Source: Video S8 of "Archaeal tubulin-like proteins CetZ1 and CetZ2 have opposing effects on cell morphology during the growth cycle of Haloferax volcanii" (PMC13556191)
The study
The authors use deletion, overproduction, point mutants and fluorescent tags to ask what CetZ2 does in this shape-changing archaeon during the culture growth cycle, and how it relates to its paralog CetZ1.

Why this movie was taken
To see how each tagged protein behaves when the other CetZ, normal or mutant, is made in the same cell. All cells are wild type carrying a plasmid that overproduces one mTurquoise2-tagged CetZ (blue) and one untagged CetZ. Top left: CetZ1-mTq2 with CetZ2. Top right: CetZ1-mTq2 with CetZ2.E212A. Bottom left: CetZ2-mTq2 with CetZ1. Bottom right: CetZ2-mTq2 with CetZ1.E218A. E212A and E218A are GTPase active-site mutations. Only the tagged protein is visible. Cells were sampled at 96 h (mid-stationary phase) and imaged on agarose pads at 1 min intervals for 30 min (printed clock 00:00 to 00:30). The scale bar value is not printed; it is 5 µm in the matching figure.

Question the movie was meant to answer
Does the GTPase mutation in one CetZ affect the localization and movement of the other tagged CetZ over 30 min?

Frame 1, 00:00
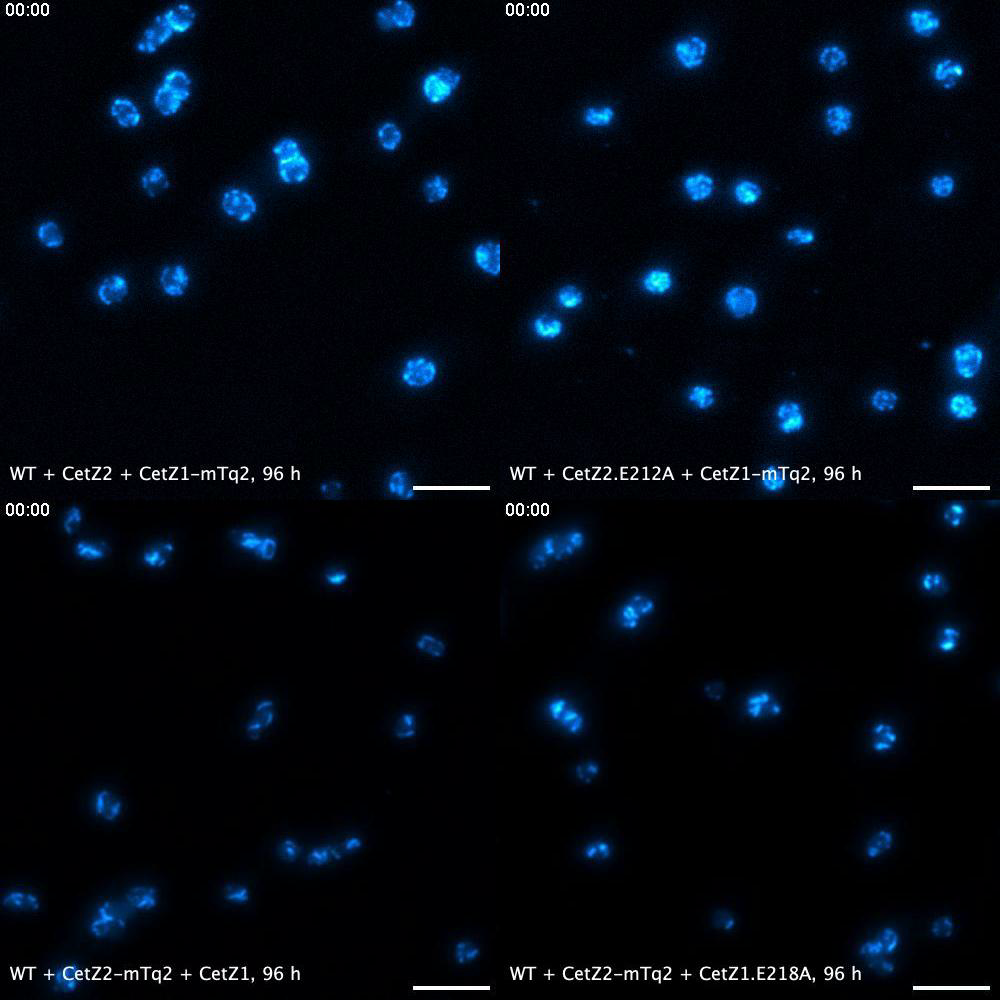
Each cell is a wild-type *Haloferax volcanii* archaeon carrying two tubulin-superfamily proteins, CetZ1 and CetZ2, one overproduced with a tag and the other overproduced unseen. Tubulin-family proteins generally assemble when GTP-bound and come apart after hydrolysis, which happens at the interface between subunits. E212A and E218A should therefore impair turnover and probably leave overly stable polymers. In other work, CetZ1 is needed for the plate-to-rod shape change and for swimming. If the two paralogs co-assemble, or compete for the same envelope sites, a stalled partner should displace or freeze the tagged one.

At the start, 96 h cells hold the two proteins differently. CetZ1-mTq2 forms many small patches around the rim and across the face of mostly round, probably plate-shaped cells, over a diffuse pool. With CetZ2.E212A the patches remain, though some cells look more evenly filled, including one large, nearly uniform disc. CetZ2-mTq2 is concentrated in a few short bars or curved filaments, often along the cell edge, with little diffuse signal, suggesting that much of it is assembled. With CetZ1.E218A these structures look somewhat shorter and blunter, but cells vary widely. Neither mutant abolishes its partner's localization; one frame cannot show whether the structures move.

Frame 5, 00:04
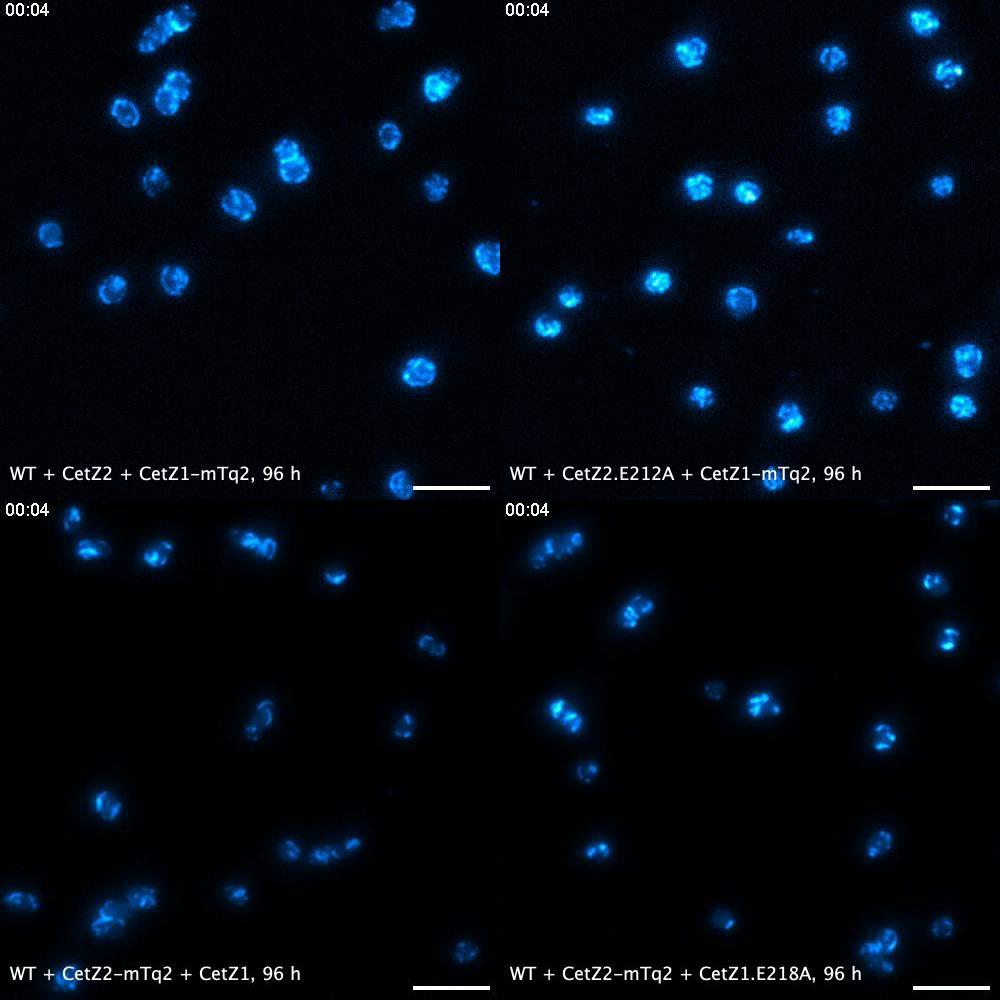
Both CetZs keep rearranging within minutes when the partner is normal, but hold their pattern when the partner carries the GTPase mutation. With normal CetZ1, CetZ2-mTq2 remodels unevenly between cells. In an elongated cell, a curved piece along one side lengthens while the bar near the other end shrinks toward a spot, and in one small cell the bars along the edges give way to two curved pieces. In a large cell near the end of a cluster, a branched figure keeps its junction, so some assemblies are steadier than others. With CetZ1.E218A, every CetZ2 bar stays in place. CetZ1-mTq2 differs just as much: with normal CetZ2 its patches redistribute and some rims look smoother, while with CetZ2.E212A nearly all cells keep the same clusters. The large disc is the clear exception, its filled face fading to leave a more distinct rim, perhaps because its diffuse pool is bleaching or redistributing.

The cells themselves barely move, so this is remodelling inside them. The mutant probably stalls its paralog through co-assembly or a shared scaffold. Fixed position does not rule out subunit exchange within a structure, and four minutes could miss slow movement.

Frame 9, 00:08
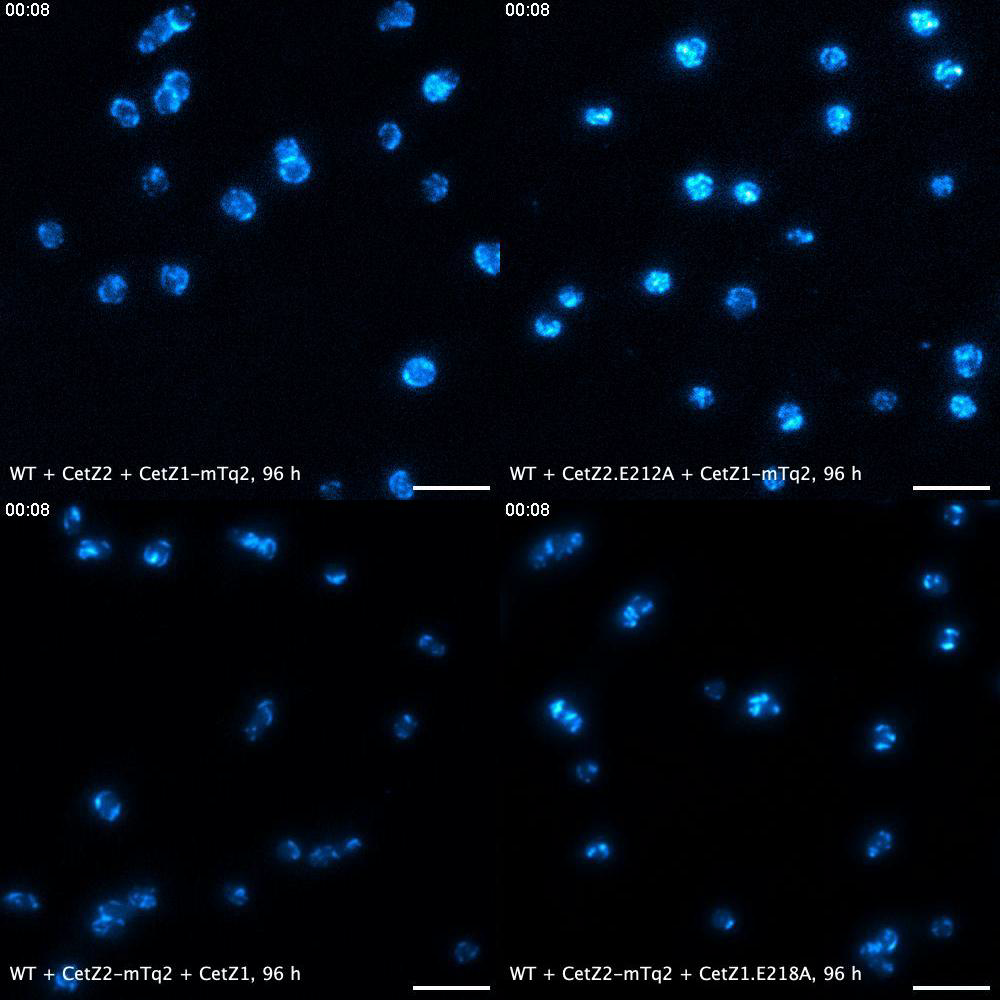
Over another four minutes, both CetZs keep remodelling beside a normal partner, while the mutant partners still hold them in place, so the difference now looks persistent rather than a chance pause. With normal CetZ1, CetZ2-mTq2 in one isolated round cell shortens its long curved bar on one side while the opposite bar lengthens. One cell in a short chain turns two blobs into a hook along its edge, and in a small cell one of two end bars fades while thinner pieces appear. These could be filaments sliding along the membrane, or disassembling and regrowing; one-minute sampling cannot separate the two. With CetZ1.E218A, bars keep their positions and angles cell by cell.

With normal CetZ2, CetZ1-mTq2 patches reshuffle, and one large spotted cell becomes more evenly filled. With CetZ2.E212A, clusters persist, and even the large disc now keeps the rim pattern it had four minutes ago.

Cell outlines stay nearly constant, so this motion is not driving shape change on this timescale. If it depends on hydrolysis, as expected for this family, cells at 96 h must still supply enough GTP for turnover.

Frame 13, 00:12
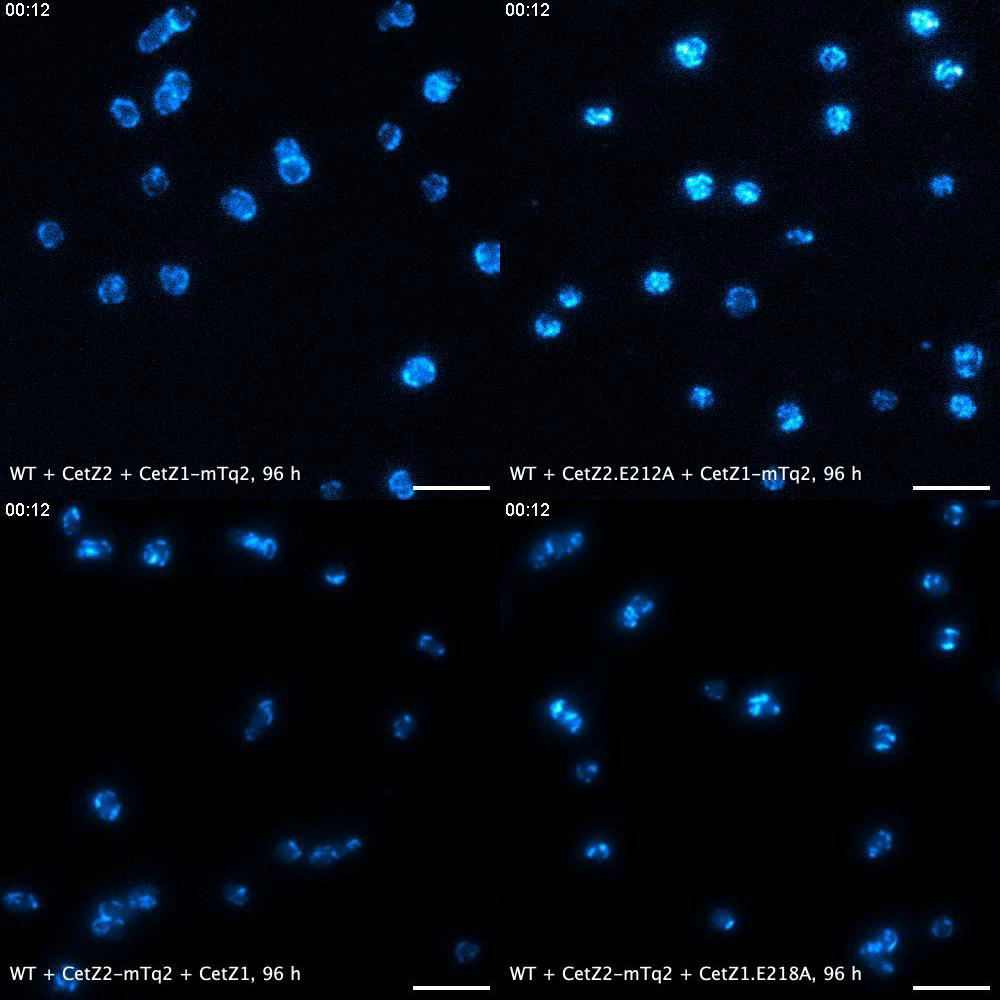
CetZ2 beside normal CetZ1 is rearranged by both joining and splitting of its pieces. In the elongated cell, two curved pieces at one end have met to form a continuous hook, while the remnants at the other end fade. A round cell near the top of its group trades a long bar and rim arc for several short bars. The isolated round cell keeps its two bars and gains a short fragment on the edge between them, and the large clustered cell extends one arm of its branched figure along the edge. This mixture fits continuing turnover or reorientation of membrane-associated polymers.

With CetZ1.E218A, CetZ2 bars still keep their positions and angles, now through 12 min, which makes slow movement a less likely explanation for their apparent arrest.

CetZ1 beside normal CetZ2 also keeps redistributing: one round cell loses an internal streak and is left with a smoother rim. With CetZ2.E212A clusters remain fixed in nearly every cell. The large disc again differs, with signal at opposite sides of its rim forming brighter patches. Uneven mutant levels could explain this, though the movie cannot show them.

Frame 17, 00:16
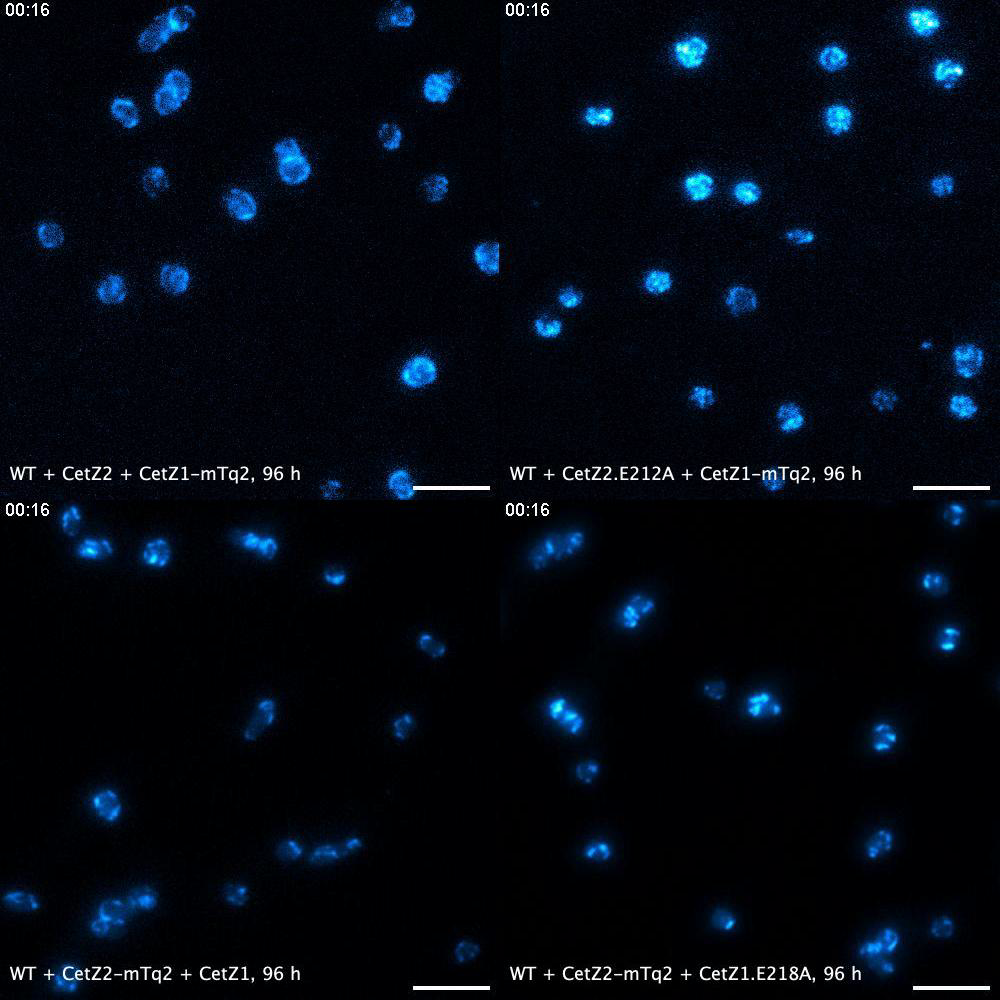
The two tagged proteins stay mobile beside a normal partner and held beside a GTPase mutant, now past the halfway point. With normal CetZ1, CetZ2-mTq2 in the elongated cell breaks its hook, leaving two shorter pieces toward one end. In the isolated round cell, the small fragment between the two bars lengthens and lies further along the edge, so three pieces now line the rim. Bar length therefore goes down as well as up, probably through breakage or subunit loss and through regrowth, although a filament tilting out of focus would look similar.

With CetZ1.E218A, the same CetZ2 bars persist cell by cell, including closely paired ones, with no visible merging or splitting.

CetZ1-mTq2 beside normal CetZ2 also reorganizes: a round cell that was patchy on both sides now carries more signal along one side of its rim, and another collects it into streaks on one side. The large bright cell changes little. With CetZ2.E212A clusters endure in almost every cell, so the restraint on CetZ1 is about as strong as that on CetZ2; the large disc still changes slightly.

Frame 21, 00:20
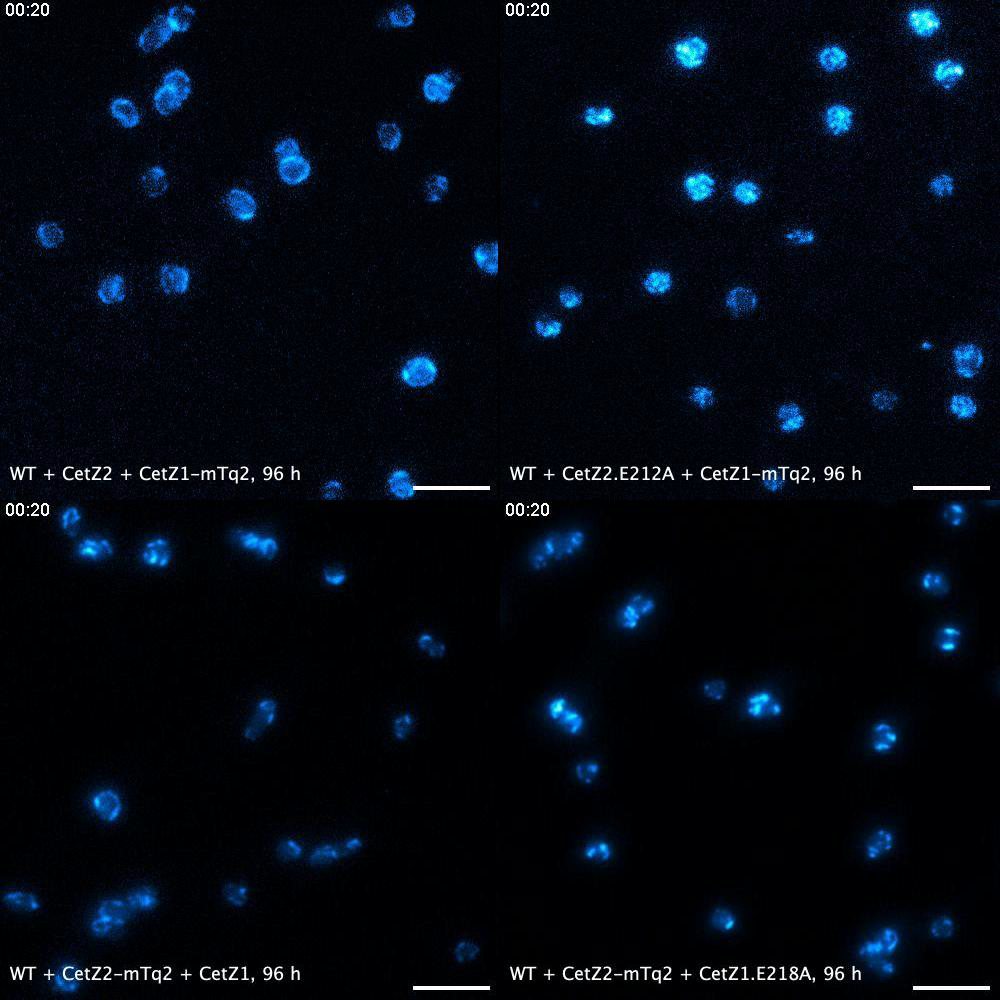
CetZ2 beside normal CetZ1 reaches new arrangements rather than returning to earlier ones. In the isolated round cell, the heavy bar on one side stays, while the fragment and the bar on the other side draw together into a longer arc. They may be joining or growing toward each other, or reorienting along the envelope. Other cells in this field change less than they did in the first minutes, so remodelling is beginning to slow. That it continues at all at 20 min still argues against imaging damage alone as the cause of arrest in the mutant strains, where structures were still from the first frames.

With CetZ1.E218A, CetZ2 bars hold nearly the same positions and angles, consistent with a stalled shared assembly.

CetZ1 beside normal CetZ2 lies more clearly at the rim in several cells, and the lower cell of a touching pair now shows an almost continuous hollow ring. With CetZ2.E212A clusters persist, including both halves of a two-part cell. Small changes in the dim disc are becoming hard to separate from noise.

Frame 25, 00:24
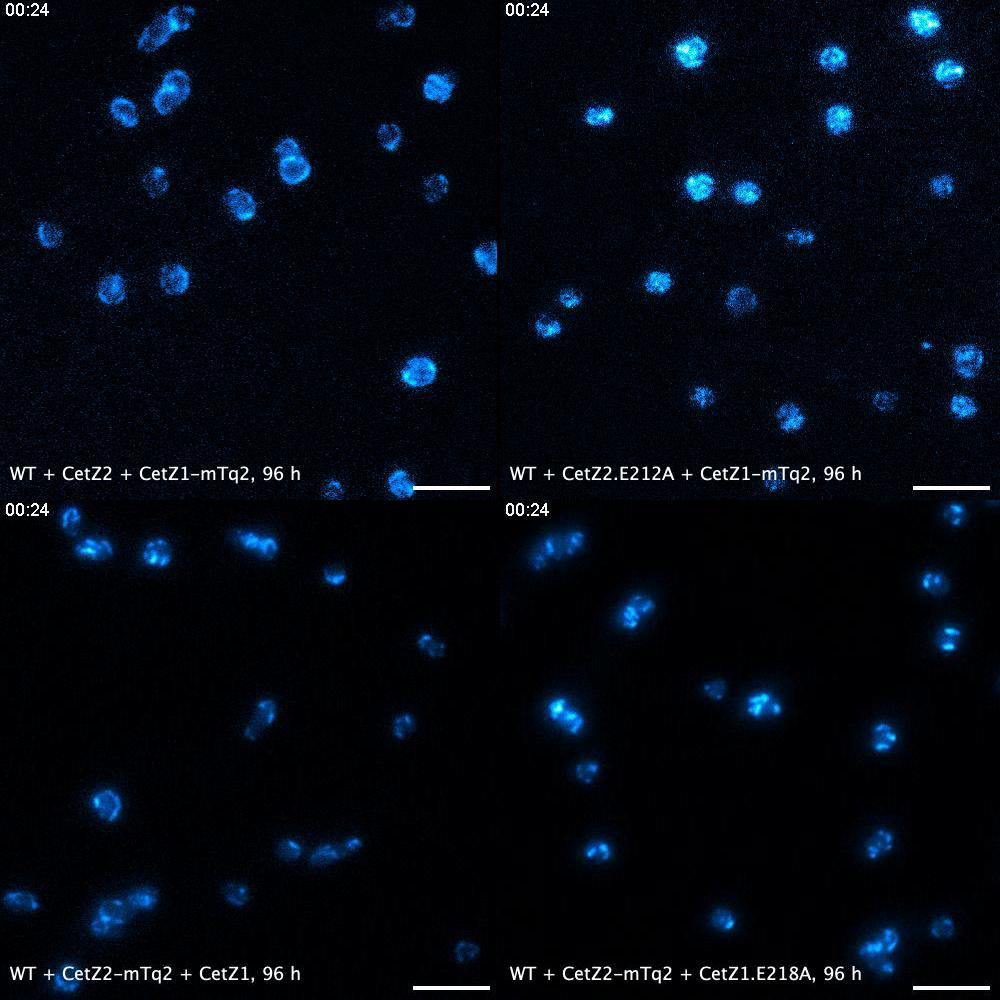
CetZ2 beside normal CetZ1 has slowed markedly: its patterns now change several times less over four minutes than at the start, while CetZ1 beside normal CetZ2 slows less. The isolated round cell keeps its heavy bar and completes a continuous arc along the opposite edge. The elongated cell keeps its pieces at one end, and the clustered cell keeps its branched figure. CetZ2 may be settling into a steadier arrangement, or turnover may be failing as cells run short of energy or accumulate light damage. With CetZ1.E218A, paired and clustered CetZ2 bars keep their arrangement, so the contrast between the two strains is now smaller than it was early on, though their histories differ.

Beside normal CetZ2, CetZ1-mTq2 in a small round cell contracts from a crescent along one side toward one end, and in a touching pair it gathers near the junction. With CetZ2.E212A, clusters show no change that exceeds the rising noise, including in the large disc and the two-part cell. There is thus no good evidence here that CetZ1 keeps a larger mobile fraction than CetZ2 beside a mutant partner.

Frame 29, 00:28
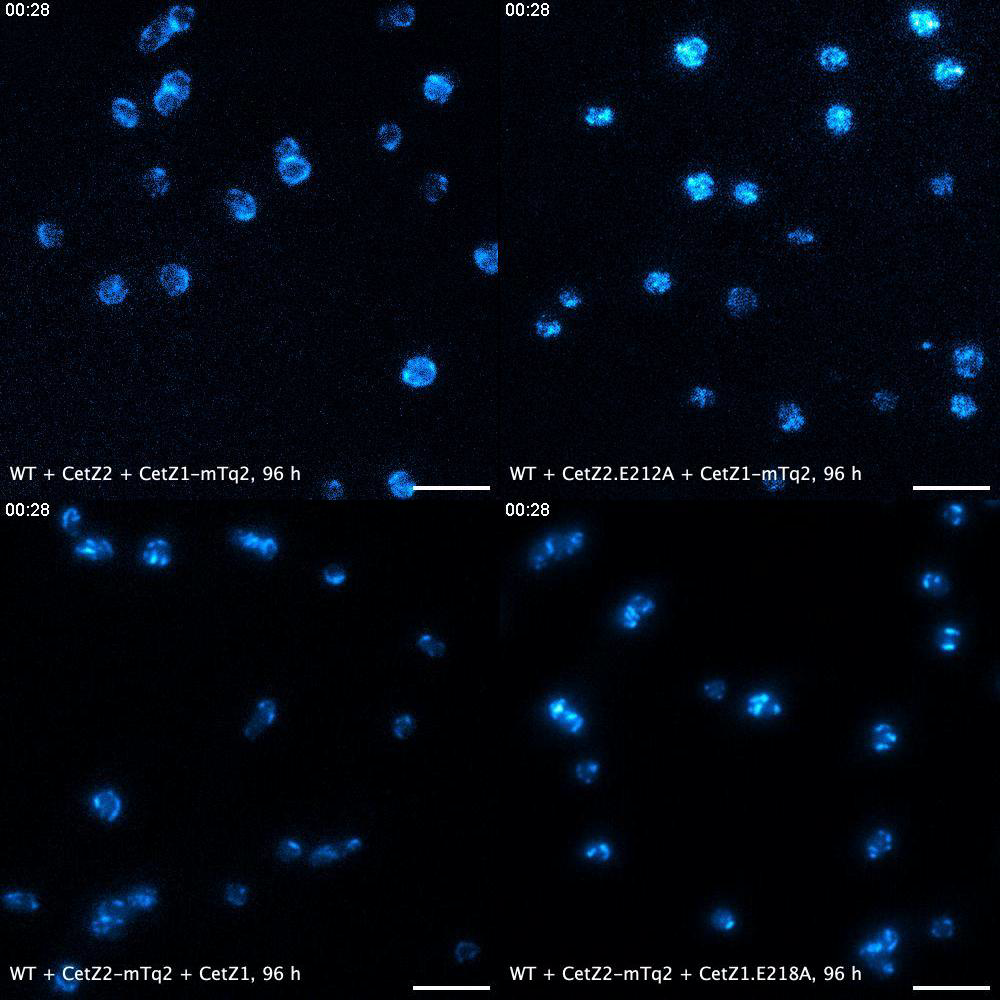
Near the end of the movie, the GTPase mutants still act dominantly: these cells keep their own normal cetZ genes, yet native protein does not restore free movement. A few stalled subunits per assembly might be enough to hold it, which would fit co-assembly, though the overproduced mutant could simply outnumber the native protein, or hold a shared anchor at the envelope.

With CetZ1.E218A, CetZ2-mTq2 pairs and clusters remain essentially where they were. Beside normal CetZ1, CetZ2 now changes only slightly: the large clustered cell keeps its branched figure and edge arcs, and the isolated round cell keeps its heavy bar with small changes in the brightness of the opposite arc.

Beside normal CetZ2, CetZ1-mTq2 remains the more mobile of the two: in one round cell it clears from part of the interior and settles toward one end and side, while the crescents in other small cells persist. With CetZ2.E212A clusters hold. Apparent spots in the dimmest cells flicker about as much from one minute to the next, so they are not evidence of movement.

